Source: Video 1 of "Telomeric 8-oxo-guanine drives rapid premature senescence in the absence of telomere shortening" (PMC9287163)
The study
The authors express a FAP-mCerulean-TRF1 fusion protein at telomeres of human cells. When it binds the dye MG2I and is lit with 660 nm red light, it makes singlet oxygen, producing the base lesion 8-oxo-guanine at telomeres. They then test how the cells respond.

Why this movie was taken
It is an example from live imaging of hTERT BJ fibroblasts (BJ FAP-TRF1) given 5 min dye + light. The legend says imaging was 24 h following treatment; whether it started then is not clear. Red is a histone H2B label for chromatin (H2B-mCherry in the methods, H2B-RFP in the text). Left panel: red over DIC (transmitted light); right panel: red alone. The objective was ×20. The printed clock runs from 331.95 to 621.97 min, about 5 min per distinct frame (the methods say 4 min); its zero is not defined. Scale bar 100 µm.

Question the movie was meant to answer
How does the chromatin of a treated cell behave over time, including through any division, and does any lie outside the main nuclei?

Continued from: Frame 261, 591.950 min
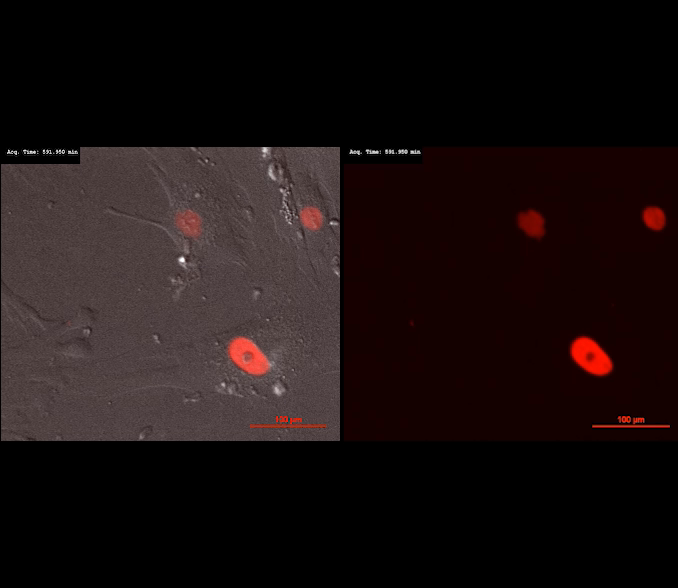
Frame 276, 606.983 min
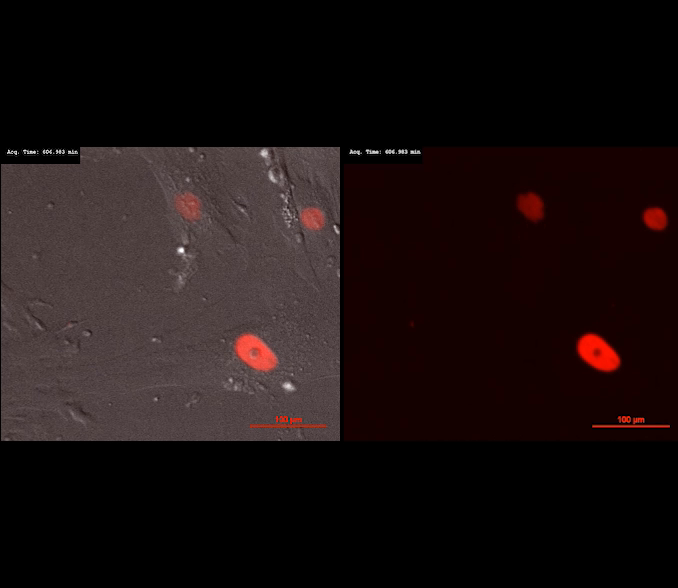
The irregular daughter has let go of its long side arm and moves on, still without restoring a smooth nucleus about 225 min after anaphase. The arm is extended at 597 min, has shrunk to a short stub by 602 min and is gone by 607 min. Losing more than half its length within 5 min fits a tensed process recoiling after its tip adhesion fails, supporting the side-arm reading over a leading edge. The nucleus moves about 5 µm before this, then roughly 11 and 7 µm. Release may have removed a drag, although traction at the front could have increased independently.

The H2B outline stays scalloped, but the small trailing tip is now hard to separate from it. At 597 min it is a low knob, and at 602 and 607 min it barely rises above the edge. The small body may be lying over or under the nucleus, or a bud may have shortened; fading from view is not proof that the nucleus reabsorbed it. The side indentation looks somewhat shallower, but turning could cause that, so it is not evidence of repair. The large neighbour's nucleus moves about 11 µm and stays smooth.

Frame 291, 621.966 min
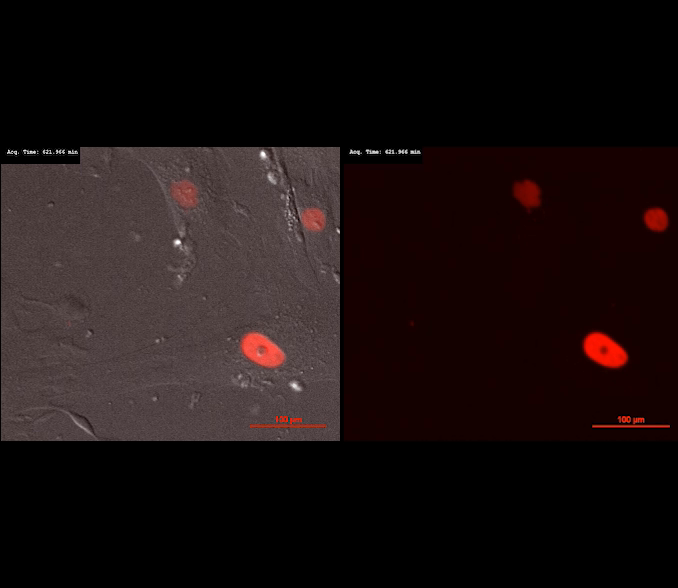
The irregular daughter ends the movie about 240 min after anaphase still crawling and with its nuclear defect unrepaired. Its nucleus advances about 16 µm in total, unevenly, while a concave cell edge stretches back to the narrow, granular rear, as expected of a tensed fibroblast tail.

A small H2B tip emerges again on the trailing side: barely raised at 607 min, pointed by 612 and 617, and by 622 a narrow projection joined to the nucleus by faint signal. It now sits about 40° round the edge from the corner it marked at 582 min, although the nucleus kept its orientation and that corner remains. Taken alone, the last frame looks like a chromatin bud on a neck. The shift along the edge instead suggests a mobile micronucleus pressed against the nucleus, provided it is the same body, or else a newly drawn-out bud. The scalloped outline persists, so the shallower indentation at 607 min was not repair.

The neighbouring nuclei stay smooth, including the large one, which travels about 9 µm. Overall, chromosomes separated without a visible bridge, yet one daughter kept a misshapen nucleus and extra chromatin; one cell cannot show that telomere damage caused this.

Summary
BJ fibroblasts condense chromatin, segregate it on a spindle and rebuild one nucleus per daughter; H2B shows the chromatin, not the telomere lesion itself. The treated cell stayed in interphase until about 347 min, condensed by 352 and held a metaphase plate from about 362 to 377. Its chromosomes had separated by 382 and a furrow had formed by 387, with no visible bridge or laggard. The roughly 30 min from condensation to anaphase shows no prolonged arrest; a treated cell in the paper's normal-mitosis movie took about as long.

The daughters respread and crawled apart, probably by actin-driven traction, and their tether lost its middle between 492 and 497 min. One rebuilt a smooth nucleus and had left view by 522. The other became lobed from about 432, was most irregular around 472–482, then relaxed only partly: it roughly doubled in area by 622, about 240 min after anaphase, yet stayed scalloped. A small H2B tip stood off its edge from 492 min, became a distinct speck by 502, and later met, left and shifted along the nuclear edge. Uneven envelope reassembly, off-axis chromosomes or a weak lamina could explain this; the movie does not distinguish them. Distances rest on a printed bar that makes the nucleus and metaphase plate look unusually large, so treat absolute micrometres with caution.

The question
The movie answers this partly. It clearly shows one treated cell passing from interphase (332 min) through a metaphase plate (362–377) and anaphase (382) to two daughters (432), one of which keeps an irregular nucleus (472–622). Extra chromatin accompanies that nucleus: the H2B speck looks outside it at 502–507 and most clearly at 537 min. From 562 min it mostly merges with the outline, it barely shows at 602–607, and at 622 it projects on faint signal like a neck. It seems to shift by about 40° along the edge between 582 and 622 while the nucleus does not turn, favouring a micronucleus pressed against the nucleus if it is one body throughout; its growth from a projection at 477–492 favours a bud at first. Both can be true: under replication stress in HeLa cells, buds arise without visible bridges and occasionally detach (PMC2851613). No envelope or telomere marker settles this. One cell without an untreated control cannot link the defect to 8-oxo-guanine, nor show how common it is.

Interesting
1. Sister nuclei differ: one is smooth, one scalloped, after the same mitosis. This could reflect unequal missegregation or local envelope failure. I am confident of the difference while both are visible, but not of its cause; in the normal-mitosis movie one daughter is also less regular than the other, but has no extra speck. Track both sisters in treated, dye-only and light-only cells, with lamin B1, BAF and centromere markers.

2. The small H2B body changes between apparent separation, contact and a neck, and seems to slide along the nuclear edge as the nucleus migrates. A bud may pinch off and then be carried as a micronucleus, or separate bulges may come and go. I am moderately confident it is chromatin from this cell, unsure of its connection and of its identity after 602 min. Use confocal z-stacks with lamin and telomere labels, then inhibit myosin II.

3. The daughters seem joined until about 492 min, some 110 min after anaphase, and then move apart faster. The tether may restrain migration. Whether it was cut or ruptured is unknown; BJ fibroblasts first held in suspension can break their bridge by traction without ESCRT (PMC5823655). Confidence is moderate. Label microtubules, membrane and CHMP4B, then sever bridges by laser.

